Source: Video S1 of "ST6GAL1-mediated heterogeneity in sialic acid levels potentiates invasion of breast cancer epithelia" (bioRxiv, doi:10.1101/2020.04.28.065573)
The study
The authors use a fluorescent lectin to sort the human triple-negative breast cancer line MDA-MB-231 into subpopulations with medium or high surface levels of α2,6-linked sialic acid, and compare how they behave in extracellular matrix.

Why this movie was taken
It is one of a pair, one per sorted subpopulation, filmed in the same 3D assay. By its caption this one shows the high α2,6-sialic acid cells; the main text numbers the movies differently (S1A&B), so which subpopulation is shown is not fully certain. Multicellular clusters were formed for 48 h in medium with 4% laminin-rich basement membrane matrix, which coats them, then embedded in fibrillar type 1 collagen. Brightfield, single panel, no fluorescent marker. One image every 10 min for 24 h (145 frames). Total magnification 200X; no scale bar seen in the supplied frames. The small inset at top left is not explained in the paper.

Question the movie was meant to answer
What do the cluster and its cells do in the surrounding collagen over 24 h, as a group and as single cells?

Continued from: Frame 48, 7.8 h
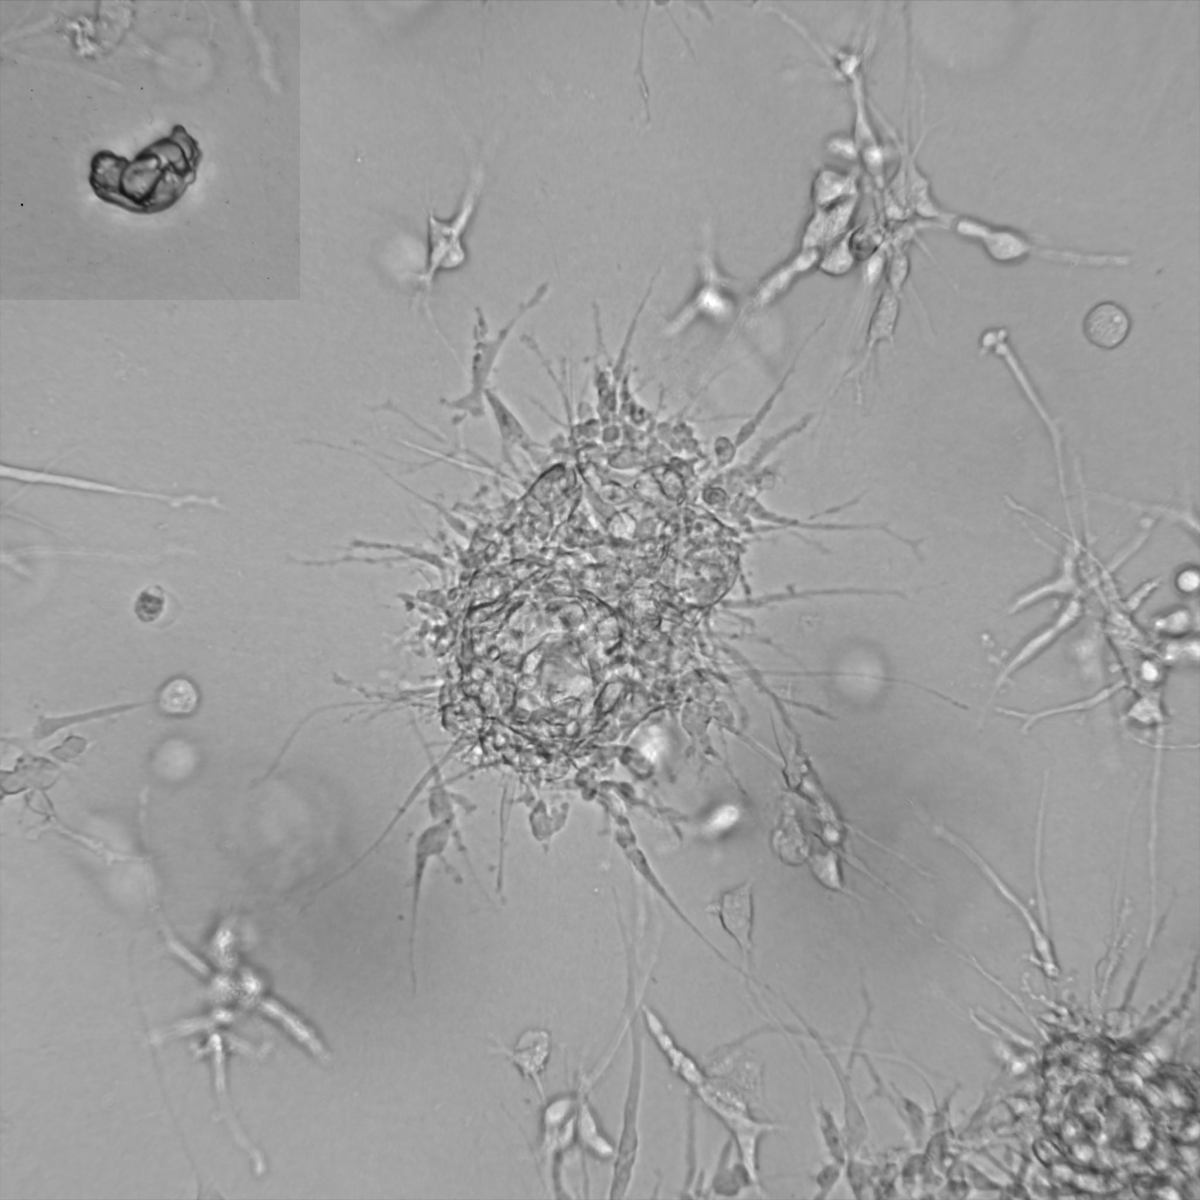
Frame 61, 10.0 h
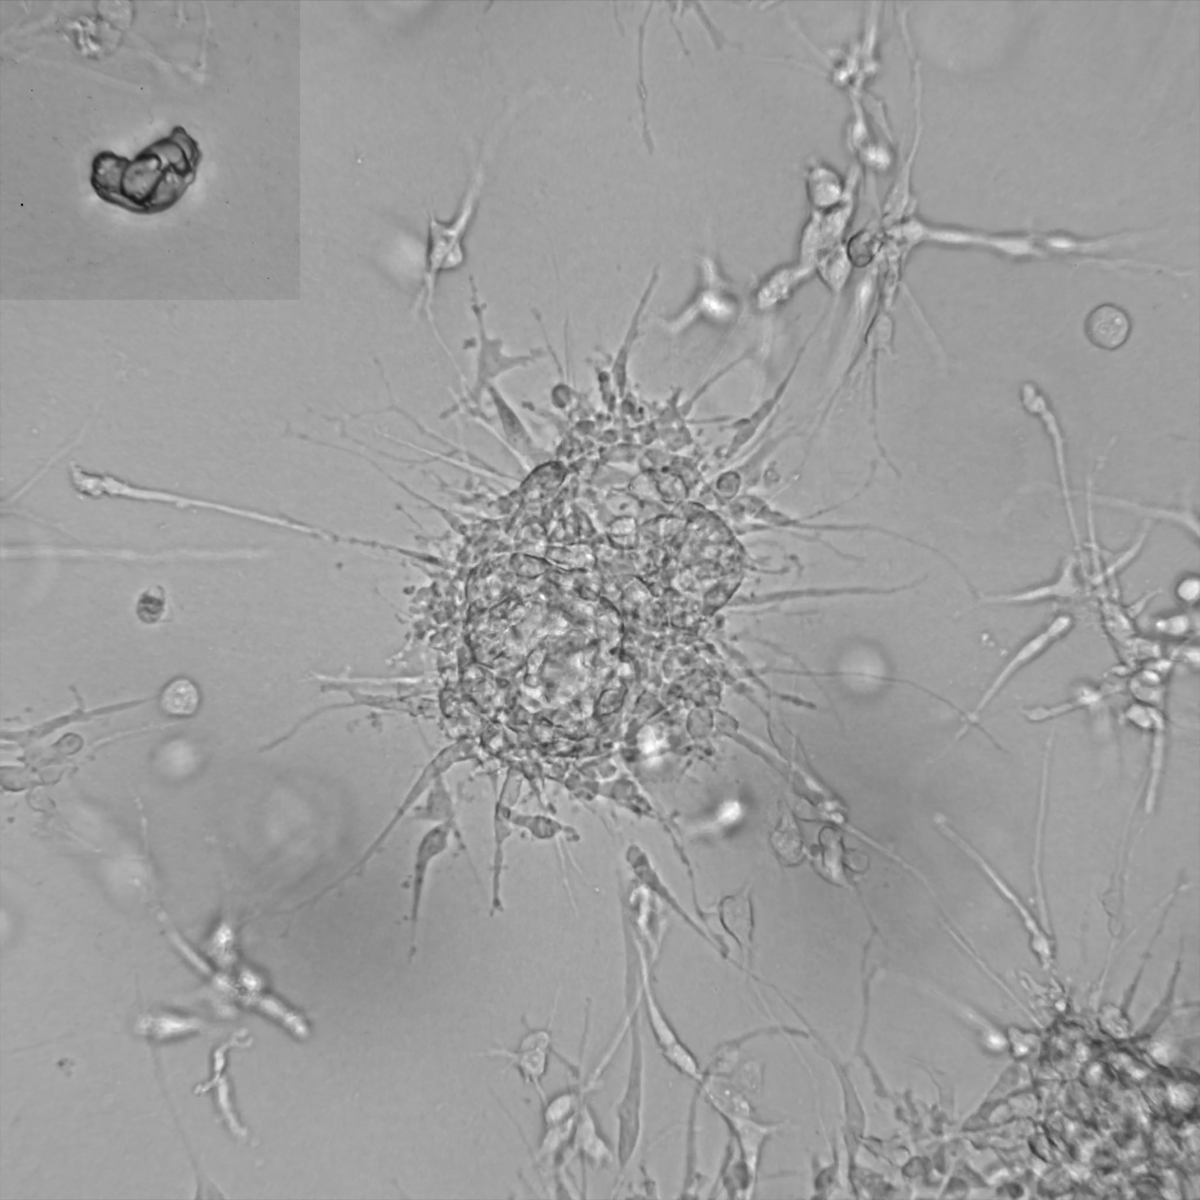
Rear release, the step that turns an extended process into migration, has now reached the main cluster. Below the larger lobe, the elongated body that was still attached has a blunt back end with clear matrix between it and the cluster by about 9.0 h, while its front still follows the earlier process. This is the first convincing single-cell exit from the cluster, although a thin or out-of-plane tether could remain. Release probably needs adhesion turnover and myosin contraction at the rear, helped by weak cell-cell contacts. The core stays intact, so this is shedding from the border.

Small groups shed too: an arm of the lower-left spiky group becomes a separate branched fragment or cell. Traffic also runs inward. A cell entering from the field edge draws its blunt rear along while its front reaches the cluster's spikes, perhaps guided by tensed collagen or chance contact.

In the upper group, the swelling on the outer arm moves outward and flattens into a spindle as the tip re-extends, supporting body translocation. Several isolated cells remain round.

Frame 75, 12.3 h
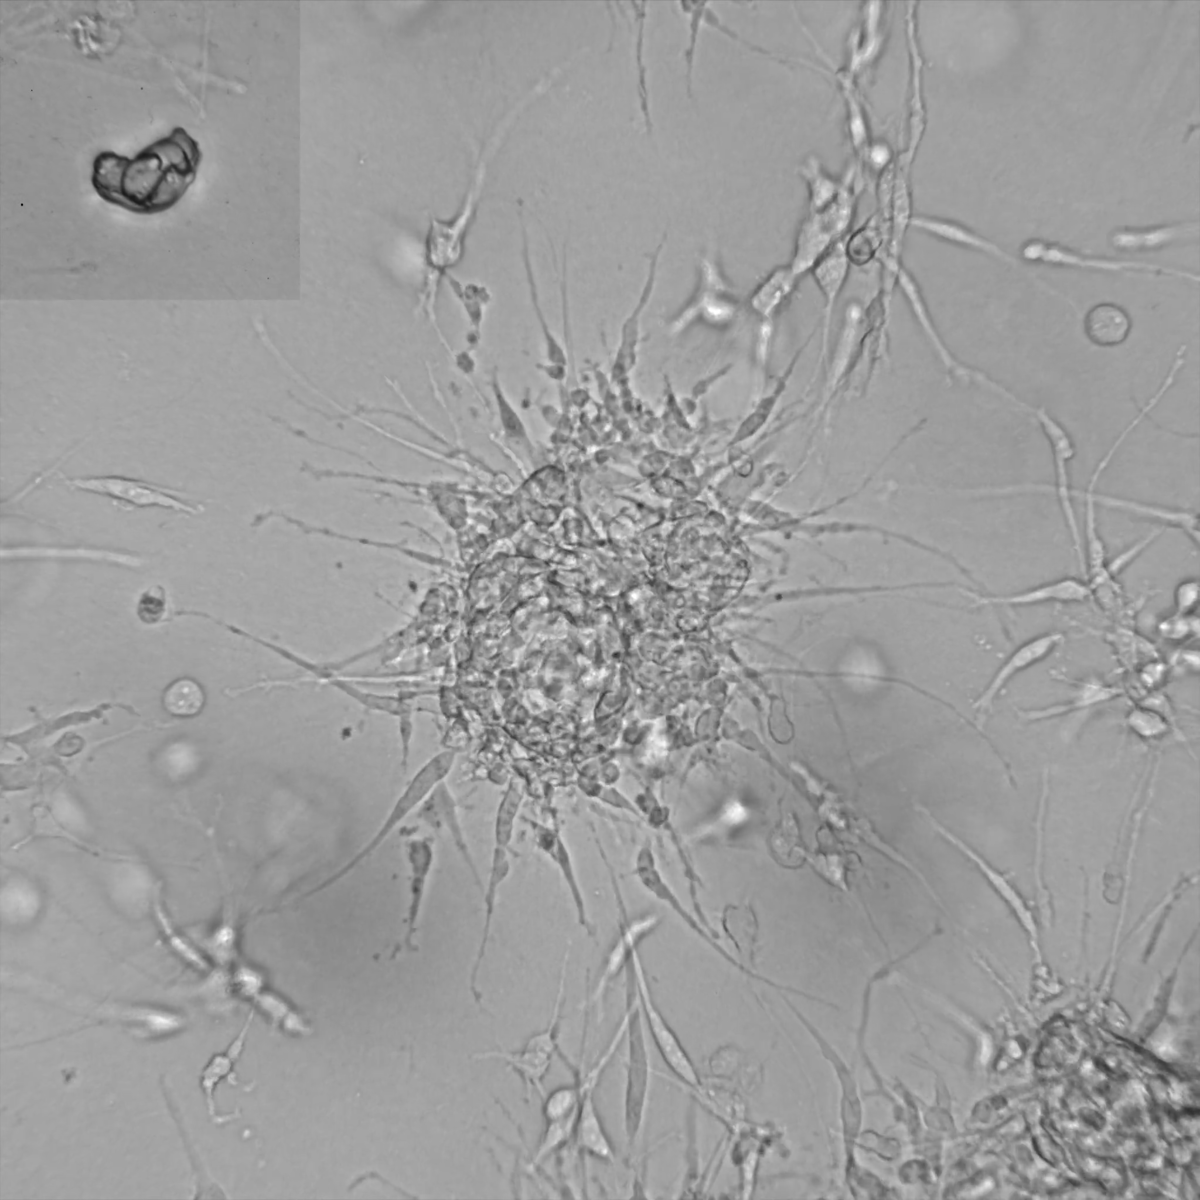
Release now shows different outcomes: some cells move on, while others stall or seem to fail. In the upper small group, the cell occupying the outer arm frees its rear, leaving a blunt back end and a gap by 12.3 h, so the swelling has progressed to separation. The escapee below the larger lobe hardly travels, although its front still follows its old path. Beside it, the lower of the two joined cells that lay outside the cluster from the start has parted from its partner; it darkens and becomes ragged by about 11.8 h, with debris near its tip. A branched cell beside the smaller lobe shrinks from about 10.8 h into separate dark beads, probably dying.

More border cells of the cluster become teardrops or spindles as their bodies fill the process bases, consistent with actomyosin drawing them into collagen still attached. The core remains intact.

Contacts remain reversible. The cell I described as moving inward loses its long front by about 10.8 h and becomes an isolated spindle, so it did not join. Conversely, the upper group sends a new process along the route of the spindle it lost, meeting that cell again at least in projection; the earlier cell may have left a track that eases the way.

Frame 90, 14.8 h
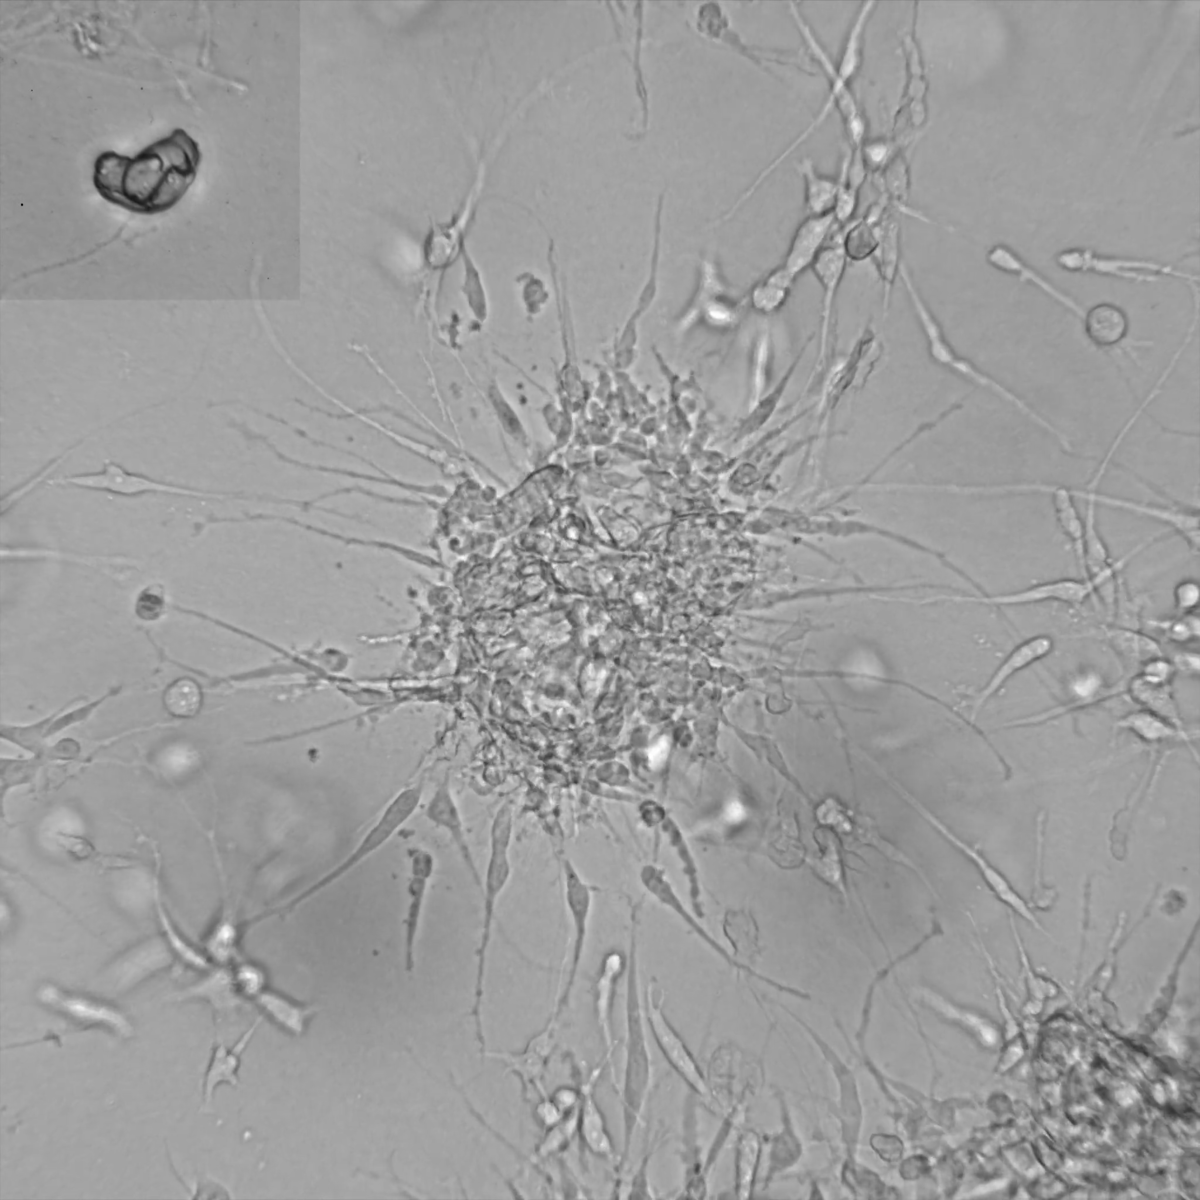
Release has spread from isolated exits to several cells along the cluster's border. Below the larger lobe, spindle and teardrop cells draw out their rears, opening collagen behind them while their fronts still follow earlier processes. On the flank, another body advances along a process bundle from about 13.2 h, then shows a blunt, rounded rear, consistent with myosin-driven contraction and failing rear adhesions. The upper small group does the same: a second cell on its outer arm frees its rear, and another body slides out along the new process that followed the earlier spindle. The core I called intact is now loosening: its two lobes blur and its margin becomes ragged, probably as cells rearrange and neighbours depart, though a focus change could contribute.

Leaving does not ensure survival. A body beyond the smaller lobe's tip, apparently released by 13.2 h, collapses into a granular clump by 14.8 h, and a cell at the lower border turns beaded. Either could be dying, but vigorous blebbing with loss of the process would look the same at this stage.

Traffic also comes inward: a spindle cell pulls clear of the neighbouring cluster, its front pointing toward this one. The isolated spindle that had lost its front extends it toward the cluster again. Detached cells therefore still probe in either direction.

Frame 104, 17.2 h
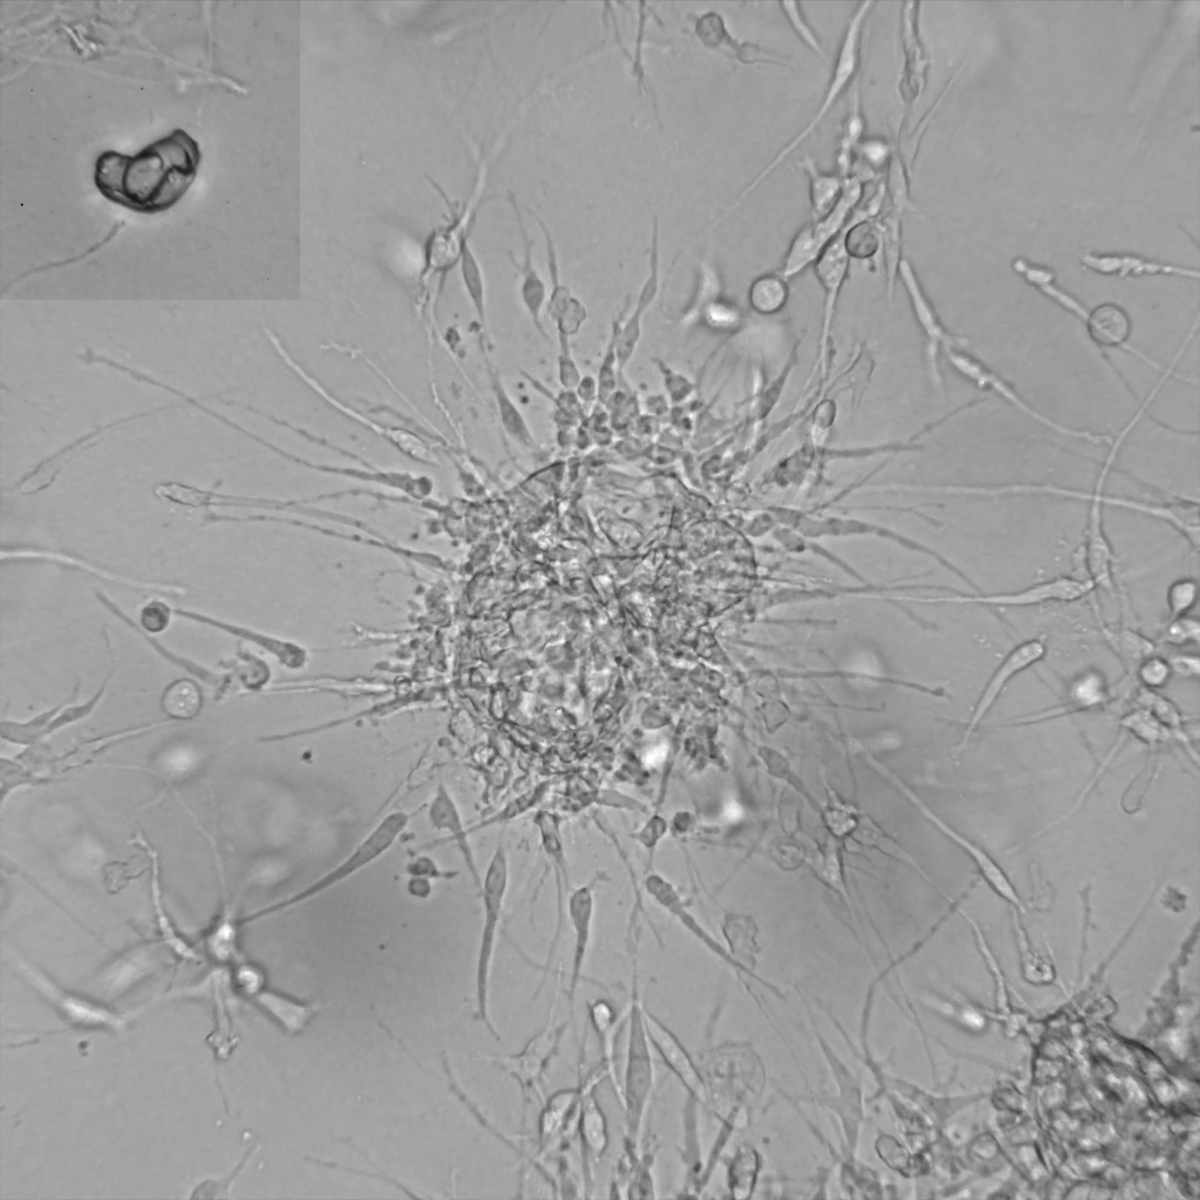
Dispersal now involves the cluster's outer layer as well as scattered leaders. At the smaller lobe's tip, packed cells resolve into a loose cap of discrete rounded bodies outside a sharply outlined core, and one large blebby cell squeezes out of the cap along a process bundle from about 16 h. The core's sharp edge over the larger lobe and much of the smaller one lies close to the cluster's outline at 0 h, so it probably marks the original laminin-collagen interface, with invaded cells outside it.

Rear release can be abrupt. Below the larger lobe, a border spindle whose frayed rear strands held at 15.3 h is free by 15.5 h. On one flank, a cell keeps its long process toward an outlying round cell for hours; its body then separates from the cluster between 16.0 and 16.3 h, probably as contractile tension exceeds rear adhesion. The cell beside it blebs vigorously. Traffic is still two-way: an outside spindle retracts its outer process and shifts toward the cluster by 16.8–17.2 h.

Collapse need not be death: the clump beyond the smaller lobe's tip re-extends processes by about 15.8 h and becomes a teardrop. Below, the beaded border cell and the ragged outlying cell break into rounded pieces, which leaves death possible for both. A cell in the upper group rounds up, probably for mitosis, but no division is visible.

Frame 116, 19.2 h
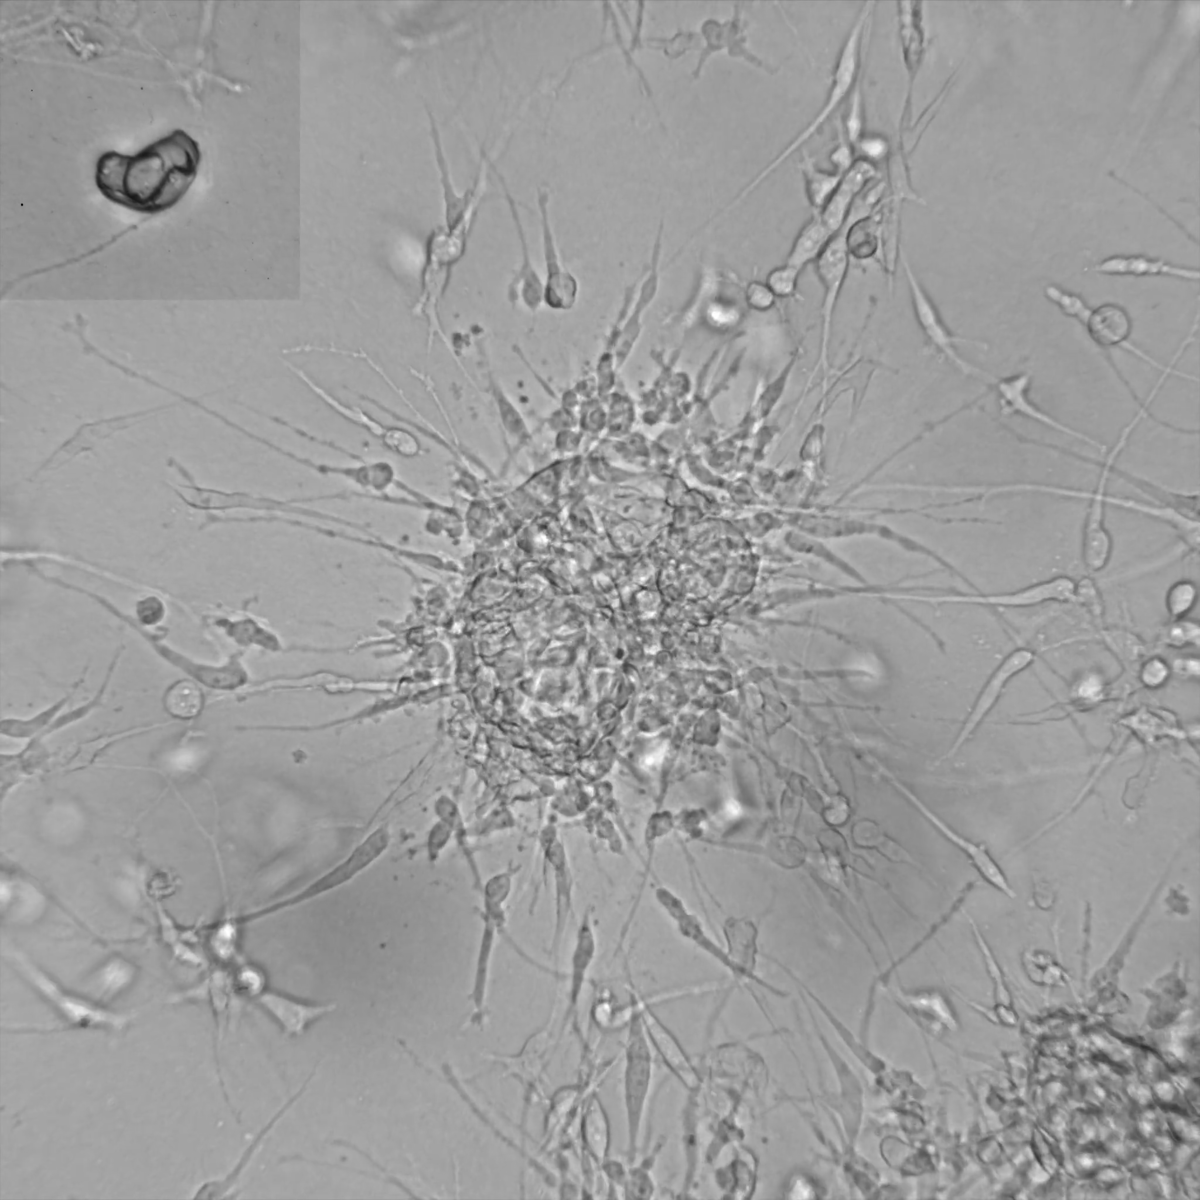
The cells now add proliferation to dispersal. The cell I flagged as rounding in the upper group splits between 17.3 and 17.5 h into two similar round bodies, which bleb and then stay side by side; rounding followed by sudden, equal division makes mitosis the likely explanation.

Around the cluster, release continues outward. Beyond the smaller lobe's tip, the blebby body withdraws from the cap and rounds up beside another, leaving clear matrix behind both. On the flank, a teardrop moves about a body length out along its process but keeps a thin tether. The flank cell that released abruptly loses its long process by about 18.7 h and shortens into a compact, ragged body farther out, so detachment can be followed by retraction. The core persists, though its border increasingly breaks into discrete cells. The smooth bulge on its flank now shows several rounded outlines, so it was probably a small group of cells, unless others overlie it.

I was too ready to call fragmentation death. Below the larger lobe, the pieces of the ragged outlying cell gather at the same spot into a spiky clump by 17.7 h, a rounded body by 18.0 h and an elongated cell by 18.2–18.5 h, so blebbing and re-spreading fit best. The blebbing flank cell also settles into a teardrop. The beaded border body stays clumped.

